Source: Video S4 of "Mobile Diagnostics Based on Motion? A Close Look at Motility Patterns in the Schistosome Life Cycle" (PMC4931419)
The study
The authors collect video recordings of schistosome life cycle stages and of harmless model organisms, and use computer vision to describe movement (speed, frequency, amplitude, path), asking whether motility could help diagnose parasites with simple imaging devices such as mobile phones.

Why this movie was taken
It records a live cercaria of Trichobilharzia, the free-swimming larva that leaves the snail and seeks a host. A cercaria has an anterior body and a forked tail. Here it is on a microscope slide coated with skin lipid, standing in for host skin. Single panel, transmitted light microscopy, no fluorescent marker; the colours report no label. The original was a VHS tape recorded at 15.63 frames per second (about 64 ms per frame), original magnification 100×, later digitised; the timing of the 125 file frames may differ from the original. No clock or scale bar is visible in the two frames checked. The material scattered over the field is not identified in the paper.

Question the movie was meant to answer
How do the cercaria and its parts move on a skin-lipid coated surface, and can that movement be measured at this frame rate?

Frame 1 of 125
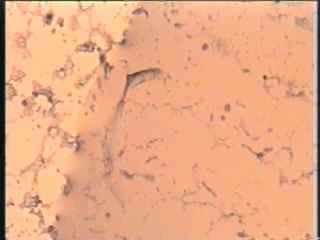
A Trichobilharzia cercaria is a non-feeding larva living on stored glycogen, with limited time to find a host, normally a water bird. Its anterior body carries the suckers and the penetration glands; its muscular tail stem ends in two furcae and drives swimming by rapid side-to-side bending. In other work on this genus, cholesterol and ceramides from duck skin serve as host cues; the attached larva then creeps in search of an entry site, and fatty acids stimulate penetration, which is accompanied by loss of the tail (PMC3480016). The lipid-coated slide supplies such chemical cues without skin to enter, so the film can test how body and tail each move on it, and whether about 64 ms per frame is fast enough to follow them.

The larva is sharply bent here. The denser arm, with a crisp dark edge and a paler flank, is probably the front of the body held fairly still. The other arm narrows from the bend to a thin neck and continues as a broader, faint strand, as expected of a tail that swept through an arc while the image was recorded. The end of that strand is too blurred to confirm a fork. One frame cannot show whether the larva is attached, creeping or trying to swim.

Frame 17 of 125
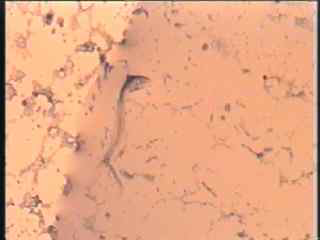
The fork is now clear at the far end of the long arm, so that arm carries the tail and the dark-edged arm is the anterior body. A thin neck between the sharp bend and the stem is probably the body–tail junction. Counting the stretch up to that neck as rear body makes the body about three-quarters of the stem's length, as measured in a Trichobilharzia species (PMC8619437), whereas the dark-edged arm alone would be far too short. The sharp bend is therefore a fold within the body, perhaps near the ventral sucker, which lies in the rear third.

Over 16 frames, about 1 s at the stated rate, the anterior body first swings its front end toward the tail side while still extended, then draws back into a short wedge, to about two-thirds of its starting reach. Longitudinal muscles beneath the tegument probably drive this shortening, though tilting could add to it. The bend does not move, so the larva makes no net advance; the ventral sucker may be holding it to the slide, but no sucker is resolved.

Meanwhile the tail stem keeps bending and the furcae swing from side to side, sometimes sharp, sometimes smeared. The tail is therefore still attached and active, and at its fastest it outruns a single exposure.

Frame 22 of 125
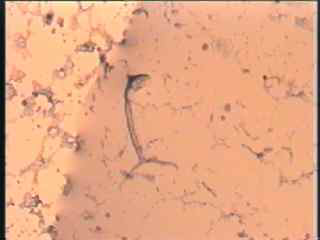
The tail keeps beating while the contracted body holds nearly still, so the two are moving independently. In five frames, about 0.3 s at the stated rate, the fork travels in one direction, from the far side of the larva to the side the front end points toward. The stem's curve changes shape between consecutive frames on the way, so it bends rather than swinging as a rigid rod, probably by alternating contraction of muscle along its two sides. Some bends may go unseen at 64 ms per frame. At the end the stem and furcae sharpen, with the furcae spread wide, which suggests a brief slowing.

The fold in the body stays where it was, so this beating yields no advance, consistent with anchorage there, by sucker or by sticking to the lipid.

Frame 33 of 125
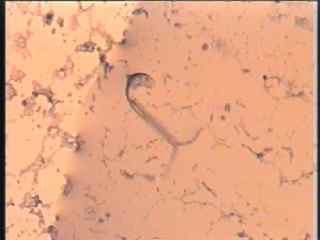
The tail beats back and forth rather than making one sweep, while the body only slowly changes shape and stays in place. Over 11 frames, about 0.7 s at the stated rate, the stem switches between S-shaped and C-shaped bends at least seven times, often within a single frame, and straightens at the end. Meanwhile the fork's range shifts farther toward the body's front side. Successive bends probably come from muscle on opposite sides contracting in turn, and the furcae trail at differing angles, as expected of flexible blades dragged through water. Since one frame can span such a change, whole strokes may be missed, so beat frequency cannot be read safely here.

The anterior body's dark edge rounds from a flat wedge into an arch and its front begins to creep outward again, probably as muscle relaxes or re-bends it, but the fold stays put and the larva gains no ground. The tail hinges at the neck beyond the fold, so the dark stretch between them moves little, as expected of rear body.

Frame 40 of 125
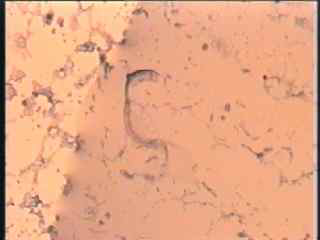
The larva now re-extends its front end while the tail beats at close to the fastest rate this film could follow. Over seven frames, about 0.45 s at the stated rate, the arched body unrolls into a longer, flatter wedge whose front reaches farther from the sharp bend. Circular muscle squeezing the body, with longitudinal muscle relaxing, probably drives this, though tilting could contribute. Together with the earlier shortening, it resembles the two halves of a creeping cycle, but the bend stays put, so no step is completed.

The stem flips between C and S shapes in almost every successive frame. Such alternation would fit about 8 beats per second, but a faster beat sampled too slowly could look the same; other schistosome cercariae can beat faster than this. The smeared furcae also point to rapid motion. Beneath these strokes, the tail's whole beating range drifts away from the body's front, opening the angle between them, so slow postural change accompanies the fast beat.

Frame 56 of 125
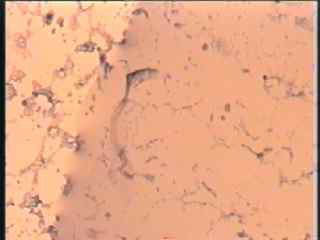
The tail settles into a strikingly regular beat for about another second at the stated rate, while the body keeps an almost fixed posture and the larva gains no ground. In every successive frame the stem flips between an S that bows toward the body's front side and a C that bows away, so muscle on its two sides is probably contracting in turn. A repeat locked to two frames for this long would fit a beat near 8 per second, or a multiple such as about 23 per second sampled too slowly. Sharpness varies and the outer stem is smeared now, so tail speed probably changes within each beat. Beneath the beat, the fork's whole range keeps swinging away from the body's front, by more than half the stem's length in all, as slow posture at the neck changes.

The front reaches no farther and its arch hardly alters. The re-extension has therefore stalled without pulling the rear forward, weakening the creeping-cycle reading; anchorage or simple sticking at the fold still fits. Fast tail beating with the body as the point of attachment is a recognised behaviour of schistosome cercariae (PMC2632657). The tail remains attached, with no sign of the shedding that usually accompanies penetration.

Dark fragments near the fork stay fixed while the tail moves, so some apparent furcal outlines there may be background material.

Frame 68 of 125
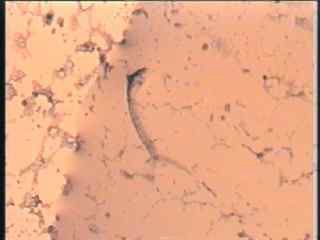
The larva shortens its anterior body a second time, so the stalled extension gives way to retraction, again without a step. Over 12 frames, about 0.8 s at the stated rate, the arched front first flattens and swings toward the tail, then draws back steadily toward the fold to roughly two-thirds of its reach while its tip tilts the other way, away from the tail. Longitudinal muscle probably contracts, first more strongly on the tail-facing side and later on the dark-edged side; tilting out of the plane could add to the apparent loss. With the fold still fixed, repeated extension and retraction fits probing or failed creeping on the lipid.

The tail still switches between bends in most frames, but its regular rhythm slips once and its swings become smaller, while its range shifts back toward the body's front side. The stem is mostly sharper than before and the furcae open wide, suggesting slower strokes, although quick reversals could still go unseen. The neck and rear body now curve continuously with the stem, so the whole hind part bends as one from the fold.

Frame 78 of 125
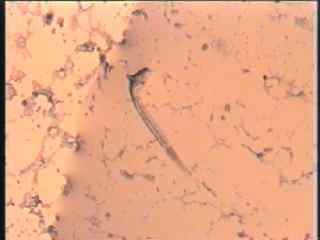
The tail's beat dies away, while the body stays shortened and anchored at the sharp fold. Over ten frames, about 0.64 s at the stated rate, the stem passes from a C to a slight S and back, straightens, then settles into a shallow curve that barely changes over the last few frames. Its two edges become crisp, as expected of a slower tail. The stem's bending muscle is probably holding a steady curve, although a fast beat between frames cannot be excluded.

The furcae open wide early on, then one fades from view until a single strand continues the stem. They have probably closed together, or the tail has twisted so that they overlap. The visible furca's tip stays almost fixed as the fork swings toward it, so it may be caught on the lipid and hindering the stroke.

The front makes almost no new extension. The outer corner of the fold is drawn out into a small point, as if the larva were held there while its body pulls away; this would suit a sucker or a patch of stuck tegument, but neither is resolved.

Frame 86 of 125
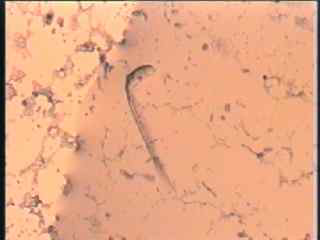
The larva extends its anterior body a second time while the tail makes a slow stroke away from the body's front side. Over eight frames, about 0.5 s at the stated rate, the short wedge lengthens gradually into a smooth arch whose front reaches farther forward. In the last two frames the drawn-out corner at the fold rounds off, so front and rear body form one continuous curve. Relaxing longitudinal muscle, with circular muscle squeezing the body, would produce this, though rolling could contribute; the lost corner may also mean that the grip at that point has weakened. The fold region barely moves, so extension and retraction repeat without a step, consistent with probing from an anchored mid-body.

The tail stem holds its curve briefly, then swings and straightens, blurring midway and sharpening again at the end. The fast S–C flipping is absent, so its muscle now probably works in slow, separate strokes. Both furcae reappear during the swing and the fork moves freely, so lasting capture of a furca by the lipid looks unlikely.

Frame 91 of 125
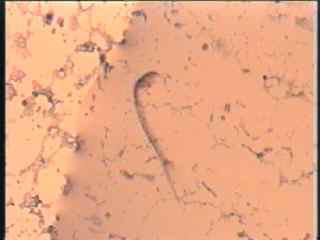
The larva loses its fixed position: for the first time body, fold and tail move together relative to the background. Over five frames, about 0.3 s at the stated rate, the fold stays almost still, then jumps within the last frame, taking the whole animal sideways toward the side its front points and drawing the body a little toward the tail. The move is about 7% of the larva's length from front to fork. The mid-body hold has probably let go or slipped on the lipid, whether a sucker released or mere sticking failed.

The body keeps its arch and extends no farther, so this is not a completed creeping step. The stem bows only gently before the jump, then curves more and turns narrower and smeared, its fork still trailing as a closed strand. A tail stroke probably dragged the loosened animal. Schistosome cercariae usually swim tail-first (PMC2632657), so this could begin swimming, but one jump cannot show that.

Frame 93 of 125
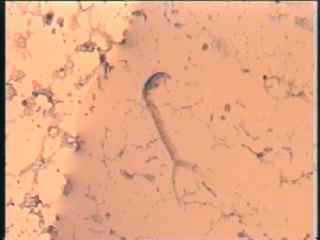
The loosened larva keeps sliding toward the side its front points, so the earlier jump was the start of a longer displacement rather than a single slip. Over two frames, about 0.13 s at the stated rate, the body moves on by roughly equal amounts in each, nearly a tenth of the larva's front-to-fork length in all. The body leads, its front ending in a hooked tip, while most of the fork's shift comes in the second frame, as the stem straightens.

Straightening may be one phase of a renewed beat, with muscle opposite the curve contracting, and its recoil may help push the body. The closed furcae open into a clear Y, which would increase drag on the water; one furca's tip barely moves, although background material there blurs its outline.

The motion runs across the tail rather than along it, so tail-first swimming is not supported. With no grip-and-pull cycle visible, passive sliding on the lipid fits better than creeping.

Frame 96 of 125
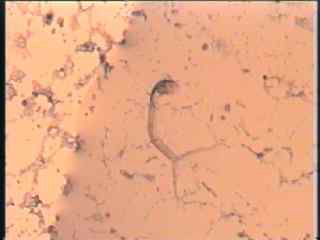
The larva has resumed fast beating, and without a firm anchor its body now rocks with each tail change. Over three frames, about 0.2 s at the stated rate, the stem goes from straight to C-shaped, back to straight, then to C again, always bowing away from the body's front side. When it curves, fork and body front draw together; when it straightens, they part. During the earlier fast beating the body stayed put, so this recoil supports a loosened hold.

Matching phases show the whole larva still drifting toward its front side, by a few hundredths of its length per two frames, with only a slight tailward component. Tail thrust probably drives this sliding; no creeping step appears. The furcae stay spread, one swinging widely, probably pushed by water. The last C is sharply kinked midway, suggesting locally stronger muscle contraction.

The alternation again matches the frame limit, so the true frequency remains uncertain.

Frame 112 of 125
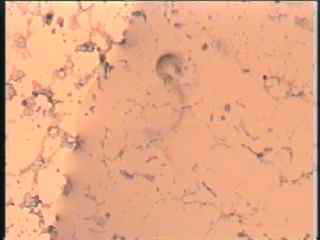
The freed larva beats with body and tail together and turns from sideways sliding to body-first travel. Over 16 frames, about 1 s at the stated rate, the stem's bow reverses in nearly every frame, now to both sides, probably by alternating muscle contraction. From the first reversal the body changes shape with it, straightening or opening to a crescent when the stem forms an S and hooking its front tailward when the stem forms a C. The body nevertheless keeps its curl toward the same side in both phases and tightens almost to a ring by the end, more than passive rocking would easily explain, so its own muscles probably contract along the inner side.

For roughly the first half second the body drifts about another tenth of the larva's length sideways and slightly tailward, while the fork hardly moves. In the later half body and fork both shift along the tail axis by roughly a quarter of the length, body leading. Tail thrust on a freed body is the likeliest cause; no grip-and-pull step appears. Schistosome cercariae usually swim tail-first, and body-first swimming has been linked to active attachment to a substrate (PMC2632657), but this stretch is too short to establish sustained swimming. The outline softens and the stem often smears, so the larva may have lifted off the lipid as well as sped up, and beats remain uncountable.

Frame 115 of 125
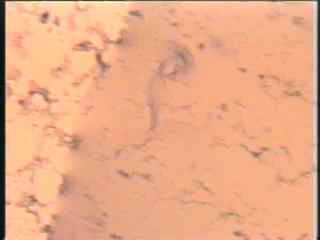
The larva continues body-first, now bending body and tail together as one coordinated beat. Over three frames, about 0.2 s at the stated rate, it alternates between an S, with the stem bowed one way, and a hooked C, with the stem bowed the other way; each time the stem bows to one side, the body swings to the opposite side. The body stays curled in the same direction in both, its front turned tailward and nearly closing a ring, so it probably holds a steady contraction along its inner side while recoil and alternating stem muscle swing it.

Matching phases show the body moving ahead by a few hundredths of the larva's length every two frames, which supports swimming driven by the tail over sliding or creeping. The spread furcae swing with the stem and probably push against water. The two-frame alternation again sits at the sampling limit, so frequency stays unknown. In the last frame the whole background shifts and smears, so slide or camera movement must be subtracted.

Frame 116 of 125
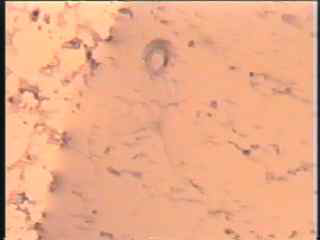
The larva continues its fast beat, swinging body and tail to opposite sides within one frame, about 64 ms at the stated rate. The background also jumps sideways; after allowing for that, the body shifts toward one side and the fork toward the other, which supports the coordinated swimming stroke. The front also lies slightly farther ahead, but these are opposite phases of the beat, so this alone does not measure progress.

The tail stem almost vanishes, probably because it sweeps fast or leaves the focal plane; slide movement and video compression could add to the loss. A faint fork remains about a tail's length behind, so nothing indicates shedding.

The body now shows a nearly complete dark rim around a pale centre. The ring is more than twice as wide as the body was when attached, too wide for one straight, rolled body with two refractile edges, so the body is probably still curled round on itself, its front almost meeting its rear. Inner-side muscle would hold such a curl, though soft focus hides where the ends meet.

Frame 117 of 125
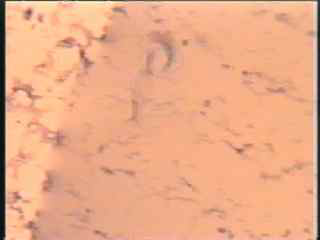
The larva is still attached to a working tail and swings body and tail to opposite sides again. The background also jumps over this frame, about 64 ms at the stated rate. After subtracting that, the fork region shifts toward the debris-bordered pale area by roughly a seventh of the larva's length, while the body shifts somewhat less the other way. Bending muscle in the stem probably drives this, with the body recoiling or flexing against it.

The outer stem reappears as a short, dark strand ending in a faint crosspiece, probably the spread furcae. It may be slowing near the end of a stroke while the unseen inner stem moves faster or lies out of focus. Its return makes the loss at frame 116 temporary.

The body's rim now opens toward the rear, with one limb leading to the tail base. This fits a hooked body, its front turned tailward, that is loosening its curl. One frame of a changing beat cannot measure headway.

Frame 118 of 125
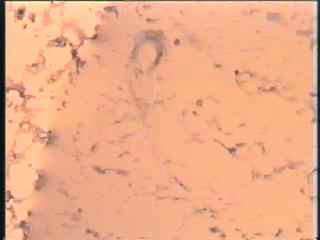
The larva reverses its stroke again within one frame, about 64 ms at the stated rate, so the coordinated beat continues. The background jumps once more; after allowing for that, the body shifts toward the debris-bordered pale area by about a twentieth of the larva's length, while the faint outer tail swings the other way by clearly more. Both reverse their directions at frame 117, as expected if muscle on the opposite side of the stem now contracts and the body recoils or flexes against it.

The tail loses its sharp outer strand and survives as a pale, slightly bowed trace behind the body, probably because it is sweeping fast or out of focus; the fork cannot be placed reliably.

The body now shows a broad horseshoe, both limbs dark and open toward the tail. One limb runs on into the pale tail and the other ends freely, so this is probably the bent body itself, rear body on one side and front on the other, its curl opening wider than at frame 117. Its front gains no clear ground.

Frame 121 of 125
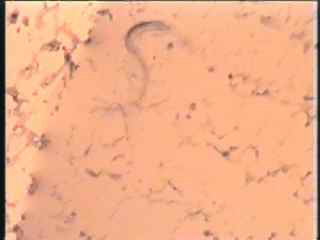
The larva keeps driving itself body-first, and its whole bending wave is now traceable as its outline sharpens. Over three frames, about 0.2 s at the stated rate, body and tail alternate from a C to an S, back to a C, then to an S. Between the last two frames the stem's middle crosses from one side to the other by nearly a fifth of the larva's length. Muscle on opposite sides of the stem probably contracts in turn; the body's front unbends in each S, by its own muscle or by recoil. The crisp C shows a curved front continuous with rear body and stem, confirming that the horseshoe at frame 118 was real bending.

Allowing for background shift, both matching pairs put the front ahead by about a twentieth of the larva's length, and the fork follows. That supports tail-driven swimming at the earlier pace, although some of the front's gain may come from the body opening its curl, and the two-frame repeat still leaves frequency unknown. The furcae spread in the C, and one trails behind the stem in the S, as expected of flexible blades.

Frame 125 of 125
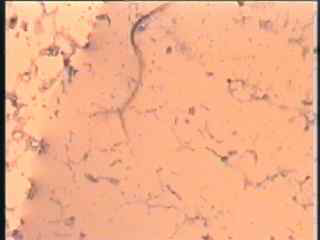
The larva keeps alternating S and C shapes in successive frames, but it now opens its curves, so its front gains ground while its fork does not. Over four frames, about 0.26 s at the stated rate, matching S phases put the front ahead by roughly a fifth of the larva's length after allowing for background shift. The fork stays almost in place in both the S and the C phases. Length traced along the curve hardly changes in the frames where the whole larva is visible, so unbending probably explains most of this reach, as muscle along the inner side relaxes or the opposite side contracts.

The stem sharpens late, suggesting slower phases or flatter contact with the slide. The spread furcae swing with it, and the tail remains attached to the end, with no shedding seen. Posture and displacement are measurable here, but alternation at the sampling limit leaves beat frequency unresolved.

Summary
A cercaria combines a muscular body, which can grip and lengthen, with a forked tail that beats for propulsion. Times assume 15.63 frames per second. For about 5.7 s this larva stayed fixed at a sharp fold within its body, probably held by its ventral sucker or stuck to the lipid, with the rear body and a thin neck leading to the tail. The anterior body shortened by about 1 s to two-thirds of its reach, re-extended by 2.5 s, shortened again by 4.3 s and extended again by 5.4 s, without completing a step. The tail beat largely independently. From about 2.2 to 3.7 s it flipped between C and S shapes in every frame; it then weakened, and from about 4.4 to 5.8 s it made only slow strokes. The corner of the fold was drawn into a point, rounded off at about 5.4 s, and at about 5.8 s the whole larva shifted. It slid sideways, fast beating returned, and from about 6.1 s the body flexed in step with the tail. From about 6.6 s it moved body-first, probably by tail thrust, with its body curled round on itself; late unbending added to its reach. In the last frame the front meets the edge of the field, so its full extent is uncertain. The tail remained attached throughout. The authors describe the larva as attaching to the lipid and attempting penetration; attachment fits the film, but penetration itself cannot be seen.

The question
Partly. While anchored, the anterior body slowly shortens and extends and the tail bends actively (frames 1–90). After release, the larva slides (91 to about 104), then travels body-first (about 104–125), with coordinated bending of body and tail from frame 97. Posture, body reach, tail curvature and displacement can be measured at this rate, provided background shifts are subtracted from frame 115 on. Beat frequency cannot: the tail changes shape between successive frames (35–58, 93–107, 111–125) and nearly vanishes in frame 116. About 8 beats per second would fit, but so would about 23 per second, undersampled. No complete creeping step appears. Without a lipid-free control, the film cannot show that lipid caused any of this behaviour; schistosome cercariae also beat their tails while attached to plain dishes (PMC2632657).

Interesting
First, body and tail work independently while the larva is anchored but bend together within half a second of release. This could mean that attachment changes nervous coordination, or that anchorage simply blocks recoil. The curl that the body holds through both phases of the beat suggests muscle of its own is also active. I am fairly confident of the change and unsure of its cause. High-speed filming of larvae held and released mechanically, on lipid-coated and bare slides, would separate these.

Second, the tail quietens (frames 70–91) before and up to the moment the larva comes loose (frame 91), and the corner at the fold rounds off in between (frames 84–86). The pause might belong to a switch from probing to swimming, or be coincidence; confidence is low with one event. Timing pauses, sucker release and slips in many larvae would test it.

Third, the anterior body repeatedly extends and retracts without stepping, and the tail is kept. The lipid may prompt probing without triggering penetration, or the suckers may fail to grip. I am moderately sure of the repeated shape change, less of its meaning, since tilting contributes. Side-view imaging of the suckers on ceramide, cholesterol and free-fatty-acid coatings, scoring steps, gland release and shedding, could decide.

